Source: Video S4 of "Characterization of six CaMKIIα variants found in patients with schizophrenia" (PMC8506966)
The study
The authors take six variants of the kinase CaMKIIα found in patients with schizophrenia and test their subunit assembly, binding to the NMDA receptor subunit GluN2B, synaptic localization, activity and expression.

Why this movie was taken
It is part of a live-cell binding assay for the association domain variants. A HEK293 cell co-expresses GFP-tagged CaMKII R396stop (green), a variant truncated within the association domain, and a membrane-targeted mCherry-tagged GluN2B intracellular C-terminal tail (red). Overlap of the two appears yellow or orange. Calcium is raised with the ionophore ionomycin (10 µM). Images are maximum projections of deconvolved z stacks. The methods give one image every 30 s over 6 min, with ionomycin at 1 min; the file has 11 frames and no printed clock, so the exact times and the frame of ionomycin addition are unsure. No scale bar is visible in the frames.

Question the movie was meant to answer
Does the distribution of the GFP-tagged CaMKII variant relative to the GluN2B tail change after ionomycin, and if so, how and where?

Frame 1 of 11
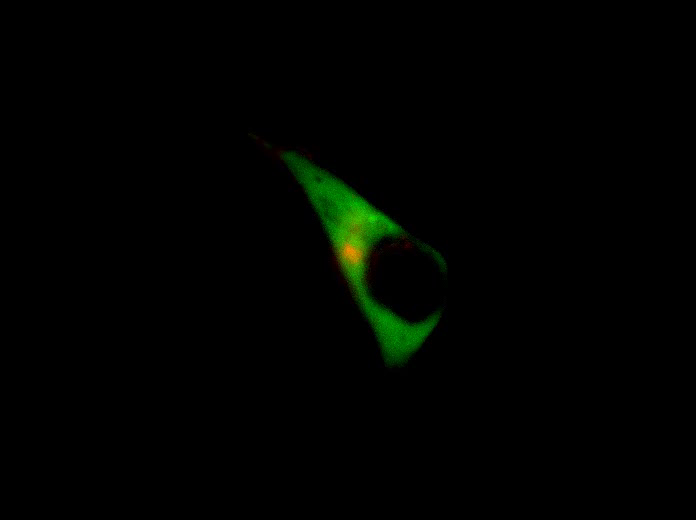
This HEK293 cell carries two halves of a synaptic interaction: GFP-tagged CaMKIIα R396stop and the mCherry-tagged GluN2B tail, anchored to membrane. In wild-type CaMKII, association (hub) domains join about twelve subunits into a holoenzyme. At rest, each regulatory segment blocks its kinase domain. Ca2+/calmodulin pulls that segment away, exposing a site that grips the GluN2B tail. The hub helps too: in this type of assay monomers that keep a hub bind GluN2B, whereas monomers cut off before it do not (PMC12236485). R396stop keeps its kinase and calmodulin-binding regions but loses much of the hub, so it probably assembles poorly and may also lack that second contact. Ionomycin will raise calcium and test whether such a kinase can still move to GluN2B.

The cell is presumably still at rest, since ionomycin was due at 1 min. R396stop fills the cytoplasm almost evenly, with only slight brightening near one edge, as expected of a soluble, unbound kinase. It is absent from a large oval that is probably the nucleus. The GluN2B tail is faint along the cell margin and nuclear rim and concentrated in a juxtanuclear patch, probably Golgi or endosomal membrane. The kinase overlaps this patch without being clearly enriched there, so the overlap need not mean binding, particularly as the projection stacks different depths together. Recruitment would show as kinase gathering on GluN2B-rich membranes while the cytoplasm dims.

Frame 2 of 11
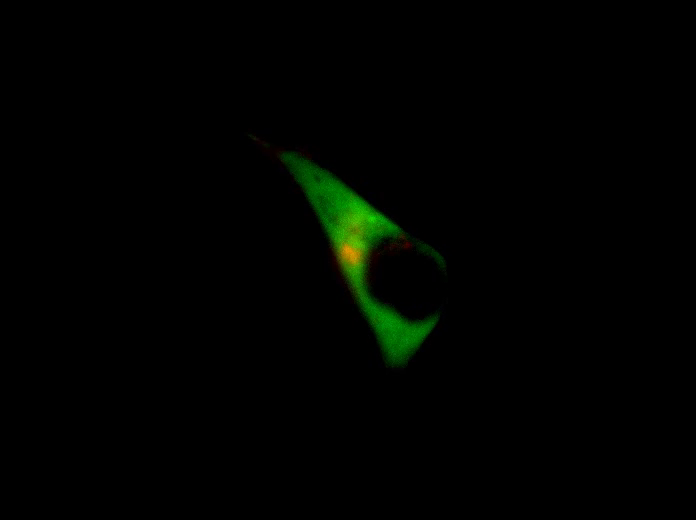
R396stop stays soluble and shows no recruitment to GluN2B over this interval, which probably still belongs to the resting baseline, though the moment of ionomycin addition is uncertain. The kinase still fills the cytoplasm on both sides of the nucleus without dimming, and none has collected along the cell margin. The GluN2B-bearing spots at the nuclear rim are slightly clearer, yet they carry no visible kinase, which fits a kinase whose GluN2B-binding site is still covered by its regulatory segment. The juxtanuclear GluN2B patch has shifted and changed outline a little, as Golgi or endosomal membranes normally do, or as a slight drift of the cell would produce. Its overlap with the kinase is essentially unchanged, so this patch sets the background against which any calcium-driven gain must be judged.

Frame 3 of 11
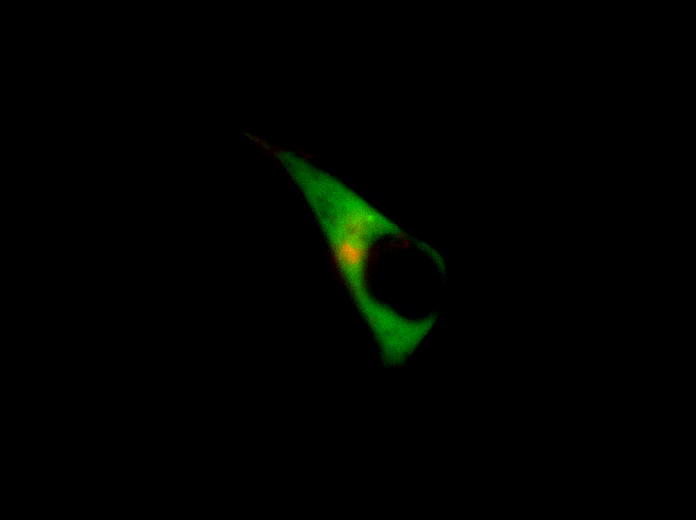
R396stop still shows no move onto GluN2B. By the published schedule ionomycin would be added at about this frame, so calcium may only just be starting to rise, if it has changed at all. The kinase remains spread through the cytoplasm, and the GluN2B-bearing cell margin and nuclear rim gain none of it. In the juxtanuclear patch the balance tips slightly toward GluN2B, the opposite of what kinase recruitment would do. That shift is small and could come from membrane movement, a slight focus change or GFP bleaching.

One small kinase-rich spot near the cell edge persists from the previous frame without matching GluN2B enrichment. It is therefore unlikely to be a GluN2B-bound pool, and may be a little aggregated variant protein or a locally thicker bit of cytoplasm. The cell's outline shifts only slightly, with no rounding or blebbing to suggest a strong calcium response yet.

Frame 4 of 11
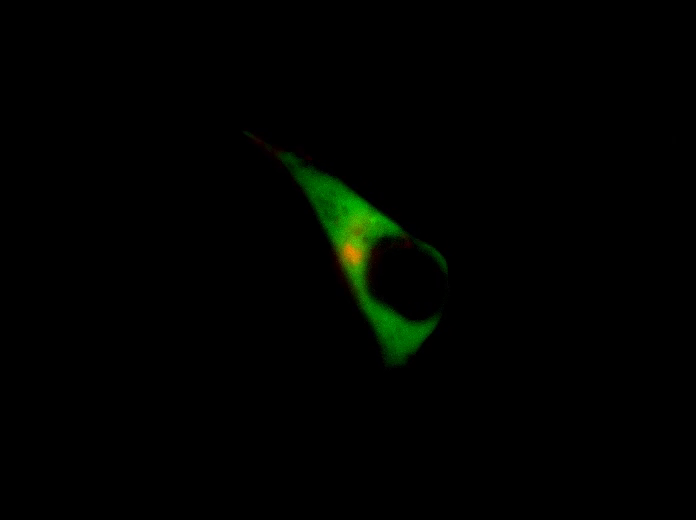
R396stop still behaves as a soluble kinase. If ionomycin went in on the published schedule, calcium has now had roughly half a minute to rise, but recruitment to GluN2B is not visible. The cytoplasm on both sides of the nucleus stays filled with kinase, and the GluN2B-bearing membrane along the cell margin and nuclear rim has gained none. The juxtanuclear GluN2B patch keeps its overlap with the kinase, and the small tilt toward GluN2B noted earlier has not grown, so it was probably fluctuation.

The kinase-rich spot near the cell edge is now fainter and more diffuse. That weakens the idea of a stable aggregate and favours locally thicker cytoplasm or a transient cluster. The whole cell has shifted slightly, and its cytoplasm thins a little at the base of the tapered process, perhaps from mild retraction. Wild-type holoenzymes can bind GluN2B within minutes of a calcium rise, so this is too early to call the variant unable to bind.

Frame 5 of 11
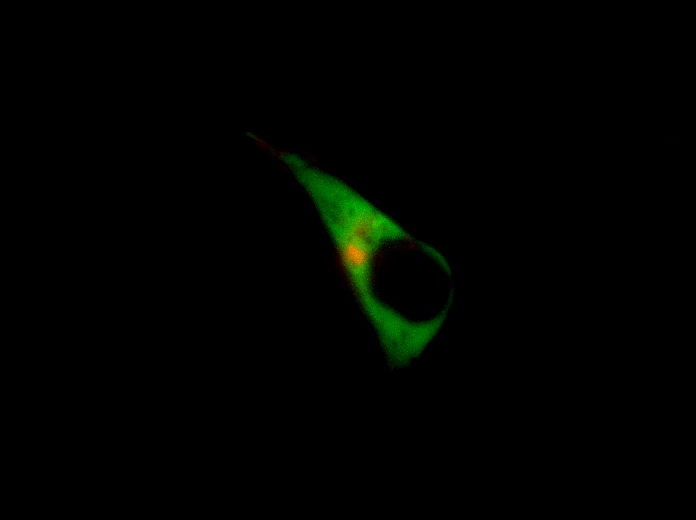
R396stop remains a diffuse, cytoplasmic kinase about a minute after the scheduled ionomycin addition, with no sign that it is binding GluN2B. The kinase signal falls by about 4–5% both in the juxtanuclear patch and in cytoplasm far from it, while GluN2B in the patch rises slightly, so the patch tilts toward GluN2B. Binding would move kinase from cytoplasm to patch; a parallel fall fits bleaching or a small focus change. The GluN2B-bearing margin beside the patch still lies outside the kinase signal. The wild-type kinase of Video S3 shows its first gain on GluN2B at that movie's fifth frame, although the two recordings need not share a clock.

One change could be mistaken for recruitment: kinase now traces a slightly more continuous thin rim around the far side of the nucleus. GluN2B is barely detectable there, so this is more likely a thin layer of cytoplasm made visible by a small change in cell shape or focus. A small kinase-poor spot in the cytoplasm beyond the nucleus is probably an organelle or vacuole excluding the soluble protein. The cell has shifted nearly as a unit, its length unchanged, which weakens my earlier suggestion that its process was retracting.

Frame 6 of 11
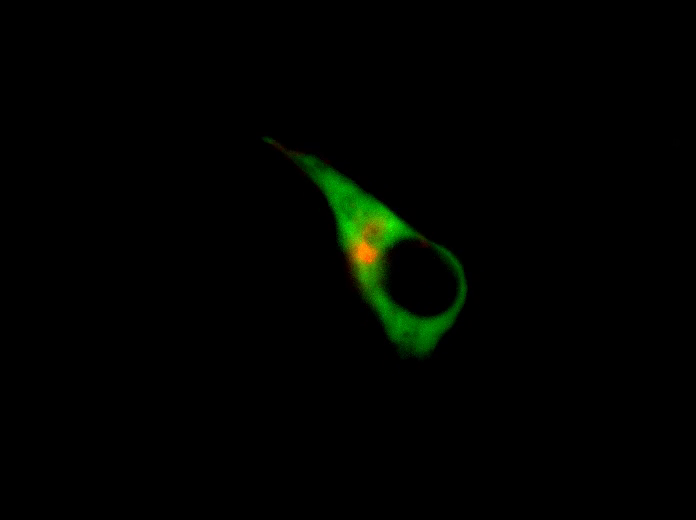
The cell abruptly changes shape and depth in the focal stack, yet R396stop still shows no binding to GluN2B. Both labels brighten across the cell, kinase by about a quarter in total and GluN2B by more, and kinase now fills a thick, continuous band around the far side of the nucleus, where GluN2B is barely detectable. Soluble kinase cannot be synthesised that fast, so more of the cell's depth has come into view or its cytoplasm has thickened. The end beyond the nucleus also draws in by about a tenth, which refocusing alone would not readily produce. A calcium-driven contraction is plausible, and ionomycin may have acted only just before this frame, later than the published schedule suggests; the disturbance of adding solution could do some of the same.

The juxtanuclear patch is brighter and broader, but mainly in GluN2B: kinase in its core rises only about 3%, less than in the cytoplasm far away. The brightest kinase lies in the cytoplasm flanking the GluN2B-rich membranes instead of on them. Beside the patch, GluN2B more clearly surrounds a kinase-poor spot, probably a vesicle or Golgi-associated compartment that excludes soluble kinase.

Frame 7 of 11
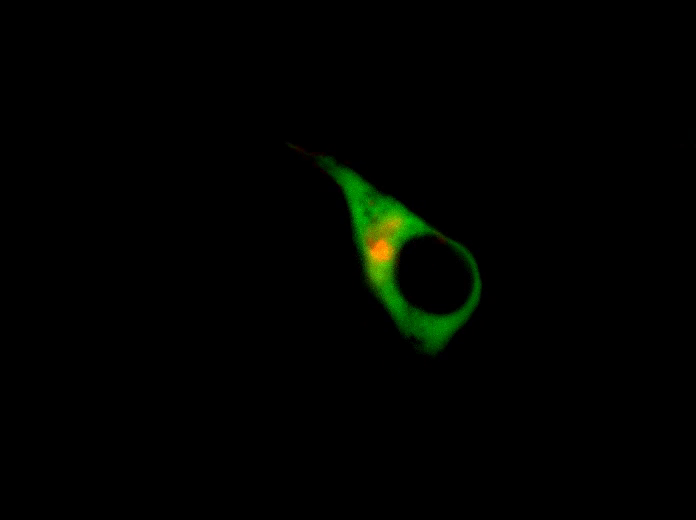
The cell finishes a quick contraction and shift while R396stop stays in the cytoplasm, about two minutes after scheduled ionomycin. The thin process draws toward the nucleus, the whole cell moves by roughly a sixth of a nuclear width, and the nucleus keeps the smoother, rounder outline it took on in the previous frame. Calcium can activate actomyosin through myosin light-chain kinase, and ionomycin contracts the cortex of other cells within minutes (PMC9913253), but nothing here reports calcium or myosin.

The ring of GluN2B around the kinase-poor spot has given way to a diffuse band reaching from the juxtanuclear patch, so it was probably a passing arrangement of Golgi or endosomal membrane, or one focal view of it. Small round kinase-poor spots toward the process are sharper, probably organelles or vacuoles; calcium-driven swelling could produce them, but so could focus. One carries a GluN2B dot and still excludes kinase.

Kinase in the patch's core rises by about a tenth. It rises at least as much in cytoplasm alongside the nucleus just past the patch, where GluN2B is far weaker, and the brightest kinase now sits there rather than on the core. Thicker perinuclear cytoplasm explains this better than binding.

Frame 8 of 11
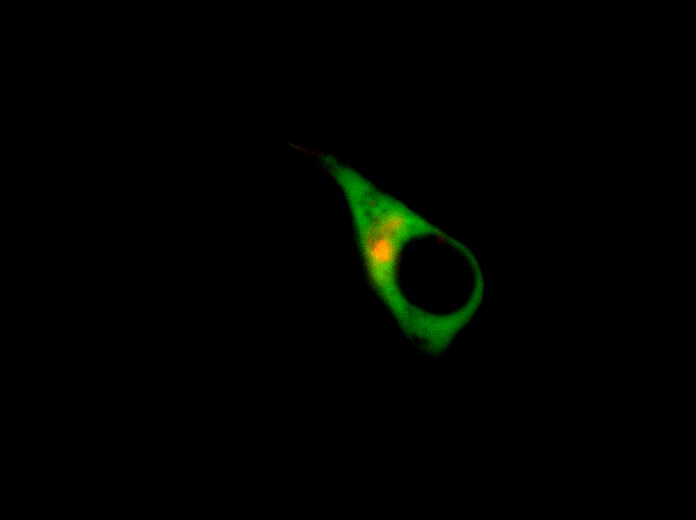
R396stop remains mostly free in the cytoplasm about two and a half minutes after scheduled ionomycin, and any binding to GluN2B is too slight to identify. Kinase in the compact core of the juxtanuclear patch rises a further 7%, for a second interval. But it also rises, by about 5%, in the cytoplasm just past the core beside the nucleus, where GluN2B is about a quarter as strong, and the brightest kinase still lies there. The gain therefore follows this stretch of cytoplasm, probably through thickness or overlap in depth, rather than GluN2B itself; a small bound fraction in the core remains possible.

Other GluN2B sites argue against general recruitment: the diffuse band beside the core, the spot at the nuclear edge and the thin process gain no clear kinase. The rest of the cytoplasm dims by only about 2%, which bleaching or a thickness change could explain.

The cell has almost stopped moving. The band and the kinase-poor spots toward the process persist, so they are probably real membrane compartments and organelles rather than a momentary focus effect. The spots have not obviously swollen.

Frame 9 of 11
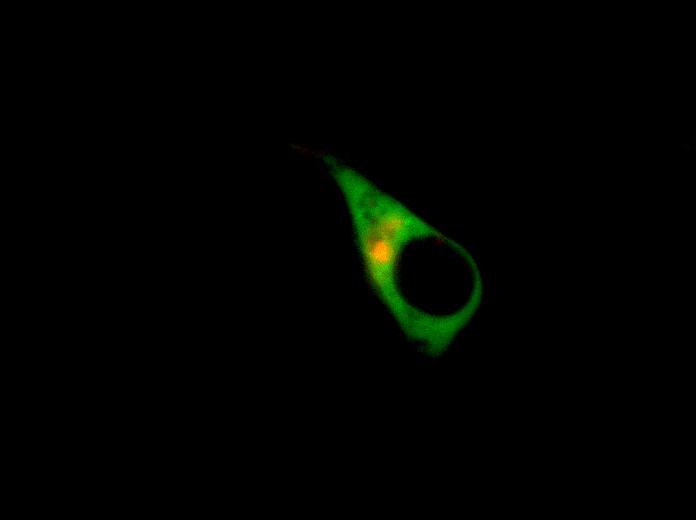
R396stop stays largely soluble about three minutes after scheduled ionomycin, and its gain in the juxtanuclear patch has nearly stopped. The core again tilts toward kinase, but mainly because its GluN2B signal fades by about 3%, through mCherry bleaching or membrane leaving focus, while kinase there rises only about 1%. The brightest kinase still lies just past the core, beside the nucleus, and not on the GluN2B peak. The diffuse band beside the core, the GluN2B spot at the nuclear edge and the thin process gain no clear kinase, so calcium-driven binding is not spreading to the other GluN2B membranes.

The cytoplasm dims slightly again, and its rim around the far side of the nucleus thins a little. This fits bleaching or a small change in shape better than transfer to the patch. At the end beyond the nucleus, a kinase-poor area now looks more like a notch in the cell edge, probably local thinning or retraction.

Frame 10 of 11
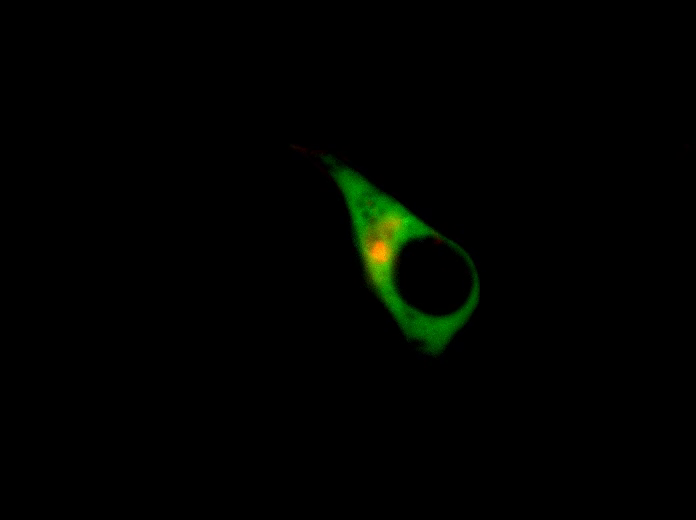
R396stop still shows no clear binding to GluN2B about three and a half minutes after scheduled ionomycin. In the juxtanuclear core kinase slips by about 3% while GluN2B holds, so the earlier gain has levelled off, and the distant cytoplasm loses only about 2%. A small bound pool that has already saturated could look like this, but so could soluble kinase lying among or over packed GluN2B membranes. The diffuse band, the spot at the nuclear edge and the thin process still gain no clear kinase. Wild-type kinase in Video S3 behaves differently: it roughly doubles on its GluN2B patch, comes to match the patch's outline, and leaves the surrounding cytoplasm about a quarter dimmer.

The cytoplasmic rim on the far side of the nucleus thins a little more but stays continuous and about twice as strong as before the abrupt shape change, so that change has only partly reversed. The notch at the far end persists without deepening, and the cell neither rounds up nor blebs. With no visible calcium readout, the lack of recruitment fits weakened binding by a truncated kinase but cannot prove it.

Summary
CaMKIIα normally assembles through its association (hub) domains into a roughly twelve-subunit holoenzyme. Ca2+/calmodulin displaces each subunit's regulatory segment and exposes the site that grips GluN2B. The hub also supports binding: monomers that keep it bind GluN2B, while monomers cut off before it do not (PMC12236485). R396stop is truncated within the hub, so it probably assembles poorly.

In frames 1–5 kinase fills the cytoplasm and is excluded from the nucleus. GluN2B sits mainly in a juxtanuclear patch, probably Golgi or endosomal membrane. Ionomycin was due at about 1 min (frame 3), but the first abrupt change comes at frame 6, so it may have acted later. Between frames 5 and 7 both labels brighten, the cell shortens and shifts, kinase rims the far side of the nucleus, and GluN2B spreads into a band beside the core. Kinase in the core rises over frames 7–8, then levels off through frame 11. Throughout, most kinase remains cytoplasmic.

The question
The variant makes no clear move onto GluN2B. Overlap rises only modestly: the pixel correlation between labels across the cell goes from about 0.45 (frames 1–5) to 0.55 (frames 8–11), and core kinase ends about 10–15% above baseline. Cytoplasm beside the nucleus, with about a quarter of the core's GluN2B, gains even more, and in frames 7–9 the brightest kinase lies there rather than on the GluN2B peak. The band, the nuclear-edge spot and the thin process gain no clear kinase. In wild-type Video S3 kinase roughly doubles on the patch, local correlation climbs from about 0.1 to above 0.9, and the cytoplasm dims by about a quarter. Thicker perinuclear cytoplasm explains the variant's gain better than binding, though a small bound fraction cannot be excluded. Strongly weakened binding is the likeliest reading, but one cell without a calcium readout cannot prove it.

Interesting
1. The juxtanuclear GluN2B compartment brightens and rearranges between frames 5 and 7. Kinase brightens across the cell at the same time, so much of the rise is probably focus or thickness; the new band persists and may be real remodelling. Confidence in the change is high, in its cause low. Test with Golgi and endosome markers, with and without ionomycin.

2. The cell shortens between frames 5 and 7: both ends draw about a tenth closer to the nucleus, and the far cytoplasmic rim, broken at baseline, remains continuous to the end despite thinning. Ionomycin drives actomyosin contraction in other cells (PMC9913253); drift alone cannot explain it. Confidence in shortening is moderate, in its cause low. Test with a calcium reporter, vehicle control and myosin inhibitor.

3. The kinase stays out of the nucleus throughout. Monomeric CaMKII constructs entered the nucleus partly in this type of assay (PMC12236485), so complete exclusion does not look like a freely diffusing monomer; R396stop may form small oligomers. But the display floor could hide a faint nuclear pool, and a tagged monomer of roughly 70 kDa may enter slowly. Confidence in visible exclusion is high, in its meaning low. Test oligomer size by fluorescence correlation spectroscopy.

